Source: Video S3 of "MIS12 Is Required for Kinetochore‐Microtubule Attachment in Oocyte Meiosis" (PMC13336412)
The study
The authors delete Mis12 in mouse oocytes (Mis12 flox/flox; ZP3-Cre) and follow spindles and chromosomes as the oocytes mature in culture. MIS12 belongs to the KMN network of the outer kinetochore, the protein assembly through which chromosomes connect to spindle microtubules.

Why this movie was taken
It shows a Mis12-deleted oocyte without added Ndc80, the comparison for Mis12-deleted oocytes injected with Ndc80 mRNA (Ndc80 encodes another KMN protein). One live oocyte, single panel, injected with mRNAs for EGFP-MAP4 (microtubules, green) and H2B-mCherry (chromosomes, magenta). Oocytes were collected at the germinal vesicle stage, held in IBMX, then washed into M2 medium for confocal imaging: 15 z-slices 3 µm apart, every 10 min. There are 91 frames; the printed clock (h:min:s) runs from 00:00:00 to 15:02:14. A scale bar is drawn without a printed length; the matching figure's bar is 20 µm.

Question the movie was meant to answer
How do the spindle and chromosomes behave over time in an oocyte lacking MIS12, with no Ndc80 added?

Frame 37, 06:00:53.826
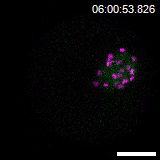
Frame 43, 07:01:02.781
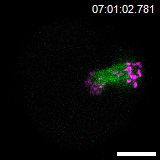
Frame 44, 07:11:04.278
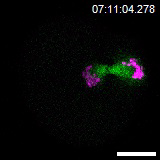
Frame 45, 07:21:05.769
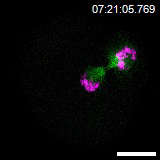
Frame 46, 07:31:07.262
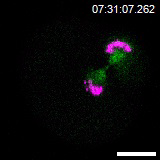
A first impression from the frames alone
Anaphase I starts early despite complete lack of alignment. Frames: bivalents are still scattered at 6:00 and 6:20, yet two groups are separate at 7:01, about six hours after probable envelope breakdown. My earlier notes put anaphase in the study's control at about 10:30, after alignment. Established: unattached kinetochores normally delay APC/C, although the mouse oocyte checkpoint is weak and Ndc80 loss is reported to impair it. Inference: this is acceleration relative to the control as well as failure to delay, so MIS12 loss may remove a timing brake (MPS1/MAD recruitment through the KMN network). One cell cannot establish this.

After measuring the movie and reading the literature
Egg cells lacking MIS12 divide too early
All four filmed mouse egg cells lacking the kinetochore protein MIS12 began separating their chromosomes two to five hours sooner than two control cells, without a stable line-up; the source paper already reports this and links it to a weakened safety checkpoint.

An oocyte normally waits until its paired chromosomes are attached and near the spindle equator before pulling them apart. The first reader saw an oocyte without MIS12 start anaphase early with chromosomes still scattered, and proposed that MIS12 loss removes a timing brake.

What cannot be tested in the movies comes first: they show no checkpoint protein and no APC/C reporter, so the cause rests on the paper's experiments.

The observation holds. In the main movie the nucleus collapses at about frame 7. Chromosomes stay dispersed through frame 41, and separation is under way at frame 42 and clear by frames 43-44. That is 6.0 h from envelope breakdown. Two other deleted oocytes took 7.3 and 5.35 h and an Ndc80-injected deleted oocyte 6.6 h; two controls took 9.5 and 10.3 h. So 4 of 4 deleted cells precede 2 of 2 controls. An automatic MAP4 clock agreed for three of the four and failed on S2, where it caught a later brightening.

Chromosome spread along the spindle before anaphase was 5.2-7.9 um in deleted cells and 1.95-3.25 um in controls, whatever the threshold. Three results limit this. The main movie's spindle may be tilted, so 'complete' misalignment rests more on the side-on spindles of S2 and S7. S4 briefly formed a partial plate within the control range. Control S5 kept stragglers.

Control S1 had its chromosomes near the equator by 5-6 h but waited until 9.5 h. Deleted oocytes therefore run ahead of the normal schedule, besides failing to wait for alignment.

The source paper already tested the explanation. It reports polar body extrusion at least 2-3 h early in 152 deleted against 138 control oocytes. It also reports reduced MAD2, BubR1 and BUB3, more extrusion in nocodazole, and loss of KNL1 from kinetochores. Breakdown rate and GV-stage CDK1 activity are unchanged. I did not find a securin or cyclin reporter, an MPS1 test, or timing for Ndc80-injected oocytes. No figure image could be opened, so this rests on text and legends.

The nearest other paper I opened finds the same for a neighbouring protein: Spc24 knockdown speeds meiosis I, misaligns chromosomes and removes MAD2. Ndc80-deleted oocytes likewise enter aberrant anaphase with checkpoint defects.

What is left is one Ndc80-injected oocyte that was also early, as KNL1 loss predicts. The finding is real and well interpreted, but it is one of the paper's own conclusions, so it scores low.

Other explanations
1. Earlier envelope breakdown or shifted clock (2%). Against: breakdown at frames 5-7.5 in 6 of 6 movies, intervals counted from it; GVBD rate unchanged.
2. Cell-to-cell or session variation (3%). For: 4 against 2 cells, p no lower than 1/15, controls from other figures. Against: no overlap, and the paper's 138/152 oocytes.
3. End-on view of a normal plate in S3 (3%, alignment only). For: round projected spindle, equal SD both ways. Against: chromosomes fill the spindle's length when it lies flat at frame 42, and S2 and S7 spread along side-on spindles. No z-slices to settle it.
4. Collapse of an overlong spindle without true anaphase (2%). Against: MAP4 midzone spike, polar body and new spindle afterwards.
5. Changed MI-stage cyclin B/CDK1 as the main cause (about 5%). Against: GV CDK1 activity unchanged. For: MI-stage activity not reported in the passages read.

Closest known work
PMC13336412 (source, opened): same finding, with population timing, checkpoint proteins and nocodazole.
PMC5342138 (opened): Spc24 knockdown in mouse oocytes; PBE at about 9 h vs 11 h, misaligned chromosomes, MAD2 lost. Same phenotype; differs in KMN subunit, and Bub3 is retained.
PMC7253481 (opened): Ndc80 flox/flox Zp3-Cre oocytes; aberrant anaphase I with securin degradation, described as consistent with checkpoint defects. Differs: no stable bipolar MI spindle.
PMC2765619 (search opening only): Bub3 as a checkpoint protein in mouse oocytes.
Left as new: only the timing of one Ndc80-injected oocyte.

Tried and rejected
Mid-density alone as an anaphase clock: noisy in S4 and S7, so onset was read by eye with it. Automatic MAP4 clock: agreed in 5 of 6 movies, wrong in S2. Narrowest in-plane axis: no plate in S3 before anaphase (lowest SD 4.1 um, frames 25-42), but this cannot exclude an end-on plate. Shifted clock: rejected by intervals. My first report said the S3 average included frame 42; that was wrong, it uses frames 36-41. The supplement labels Movie 6 'Ndc80' while the text gives NUF2 for Videos S5/S6; Movie 6 was not used.

